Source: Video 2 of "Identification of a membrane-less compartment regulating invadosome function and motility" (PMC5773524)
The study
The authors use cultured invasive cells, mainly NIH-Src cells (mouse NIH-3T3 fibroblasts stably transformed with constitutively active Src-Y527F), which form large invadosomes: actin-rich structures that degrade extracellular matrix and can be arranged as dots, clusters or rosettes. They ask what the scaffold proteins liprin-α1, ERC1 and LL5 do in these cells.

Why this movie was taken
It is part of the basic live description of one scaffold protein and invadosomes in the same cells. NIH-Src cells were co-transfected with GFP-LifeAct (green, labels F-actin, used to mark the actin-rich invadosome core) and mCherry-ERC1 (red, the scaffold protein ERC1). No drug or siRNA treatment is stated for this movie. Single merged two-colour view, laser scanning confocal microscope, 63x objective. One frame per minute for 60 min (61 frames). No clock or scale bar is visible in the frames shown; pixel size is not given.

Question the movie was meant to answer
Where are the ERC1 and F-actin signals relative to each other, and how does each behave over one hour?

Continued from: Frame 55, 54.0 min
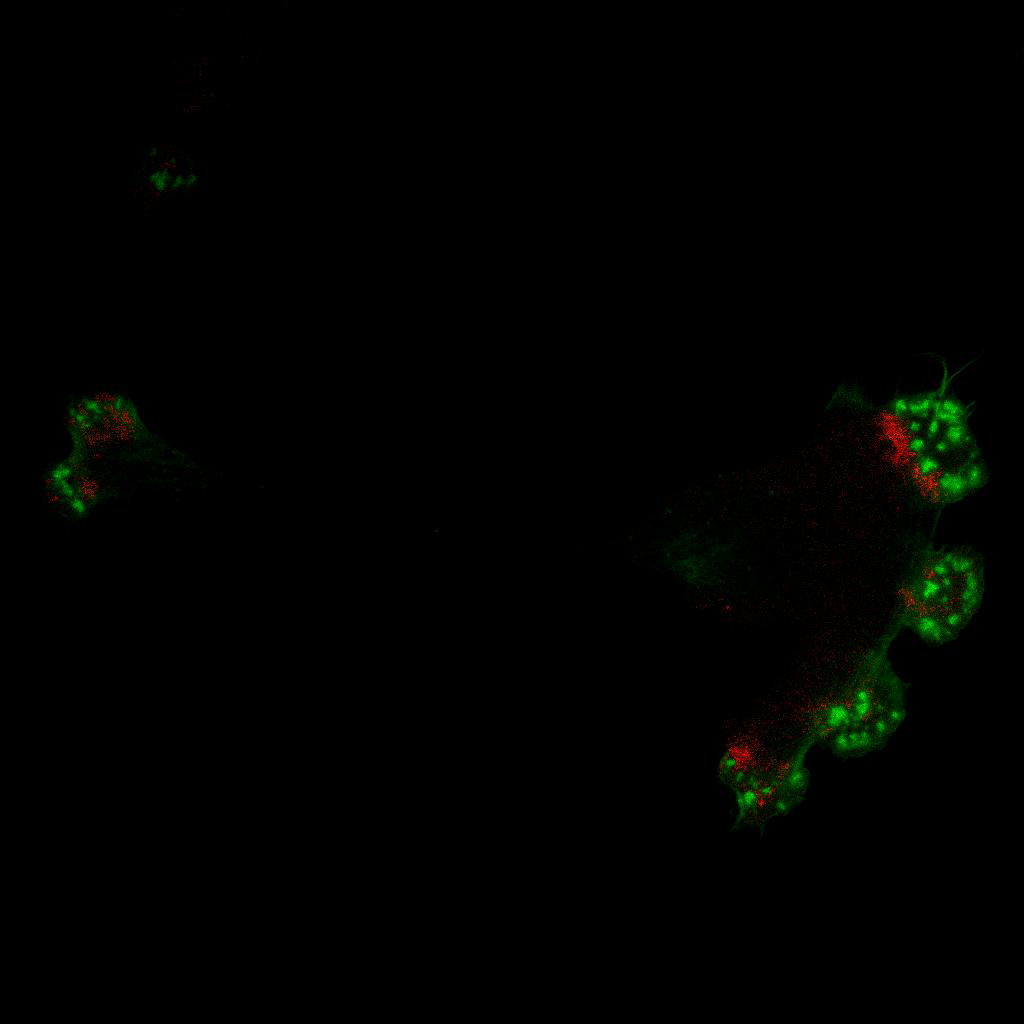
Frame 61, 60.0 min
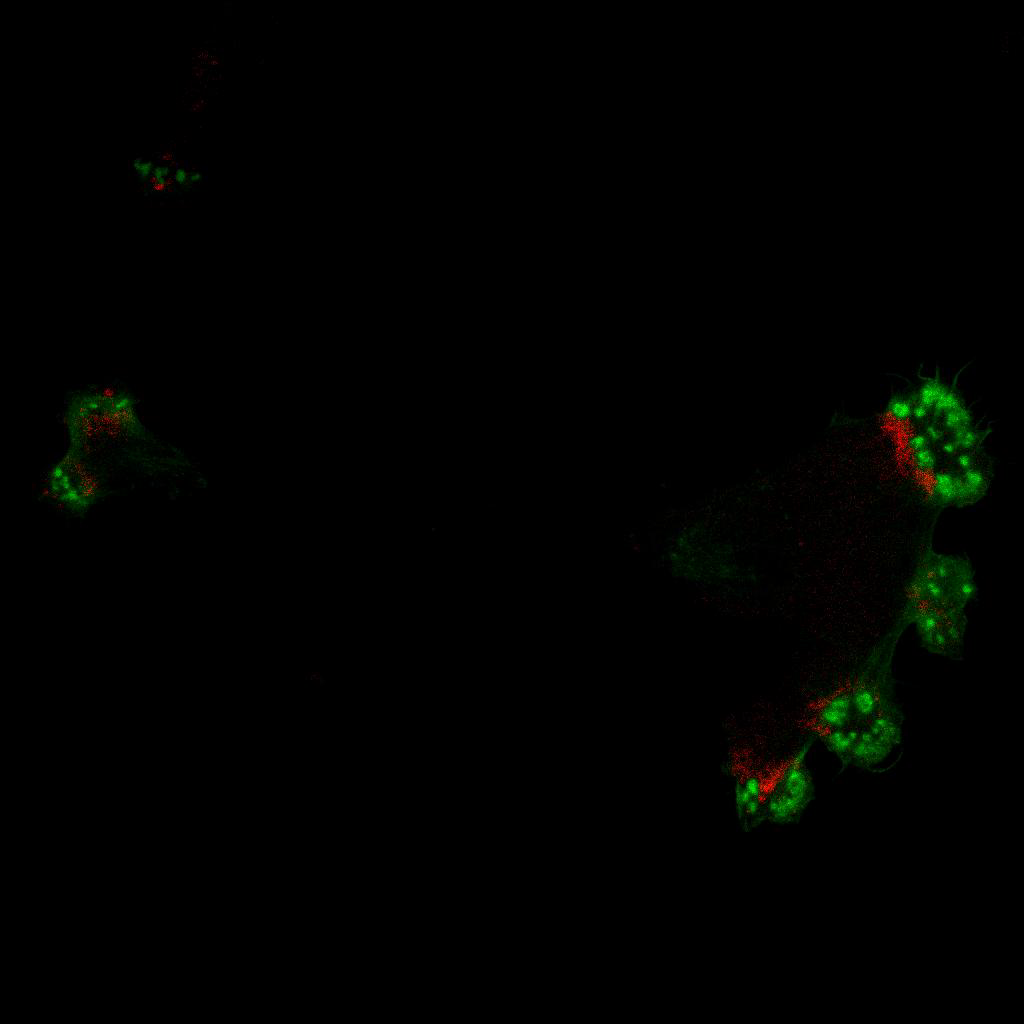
The large cell ends the hour still shifting invasive activity between lobes. The second lobe dismantles the ring of small cores it had just built: most peripheral cores are gone by 57 to 58 min, leaving a few dots in diffuse LifeAct as the lobe narrows. ERC1 speckles remain inside at 57 min and thin mainly afterwards, so here core loss leads ERC1 loss by a minute or two. Slow ERC1 exchange need not explain the lag: in edge platforms of breast cancer cells ERC1 swaps with the cytosol with a half-time near 20 s (PMC6753080), so its assembly sites probably outlast single molecules.

The third lobe instead contracts, and its cores close into a rosette-like ring while ERC1 rebuilds at its base and upper flank, outside the ring. In the lowest lobe, ERC1 redistributes from the rear patch into a dense band against the cores, which form two groups. The uppermost lobe's band persists as its cores rearrange.

The smaller cell's upper cores dwindle beside remaining ERC1. Over the hour, ERC1 thus behaves as an adjacent platform, longer-lived than the core pattern in some lobes but not in others, and not as a core component; whether it regulates cores needs perturbation.

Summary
Src-driven invadosome cores are dynamic actin assemblies that, in other work, form through Arp2/3 and deliver proteases to the matrix. In these cells, ERC1 forms patches beside the cores, mostly on the cell-body side. The large cell works through several semi-independent lobes that protrude, build cores and dismantle them out of phase. At 0 min most lobes carry small dots or curved clusters with ERC1 at their bases. By 14 min a core at the small uppermost tip has faded and rebuilt beside a steady ERC1 patch, and the third lobe has lost cores. By 30 min the second lobe's cores have collapsed into a basal cluster while the third lobe has refilled. The uppermost lobe forms a small ring near 8 to 11 min and a larger one near 34 min, when the tip's core and ERC1 begin to fade. The tail bundle splays from about 33 min and the tail retracts after about 48 min. By 60 min the tip has lost its core and ERC1, while the third lobe's cores form a ring. The lowest lobe's ERC1 patch lasts about 30 min before remodelling, whereas its cores rearrange within minutes. The smaller cell's cores separate into two groups, both flanked by ERC1.

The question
The movie answers this partly: location is clear, dynamics less so. ERC1 and F-actin cores are adjacent and largely separate, with ERC1 at lobe bases, between cores or beside them; at most times ERC1 inside cores is about half that immediately around them. The lowest lobe at 0, 14 and 30 min and the uppermost lobe at 46 and 60 min show this best. Relative speed has no single answer. ERC1 outlasts the core pattern in the lowest lobe over 0 to 30 min, the two change at similar rates in the uppermost lobe and smaller cell, and ERC1 is the more changeable in the third lobe. Core and ERC1 losses sometimes coincide, and in the second lobe at the end cores go first. Total ERC1 signal falls about fourfold in the large cell and about sevenfold in the other two while LifeAct barely changes in the two main cells, so ERC1 dimming is probably mostly bleaching and only changes relative to that trend say something local. One-minute sampling cannot track individual cores securely, and two main cells cannot establish function.

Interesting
First, ERC1 usually sits on the body-facing side of a core field, as a band in the uppermost lobe at 46 and 60 min. It could mark where microtubules are anchored, since these scaffolds form such platforms at the cortex of HeLa cells (PMC5034239). Vesicle delivery is less certain, because the scaffolds are reported to be distinct from exocytic and endocytic markers (PMC6753080). The asymmetry is clear in the large cell; the function is a guess. Imaging microtubules and MT1-MMP together with ERC1, with and without nocodazole, would test it.

Second, at the small tip one ERC1 patch stayed through a core's fading and rebuilding, then faded together with it from about 33 to 36 min. ERC1 might keep a site competent for repeated assembly, but this is one site, so confidence is low. Faster imaging of many sites, followed by acute ERC1 removal, would test it.

Third, the uppermost lobe's ERC1 band holds its signal after 30 min while ERC1 nearly halves across the cell, and its cores expand as the tip and second lobe lose ERC1. Lobes may compete for a shared ERC1 pool. The gain in share is measured; the transfer is a guess. Photoconvertible ERC1 switched on at one lobe would show whether it reaches another.

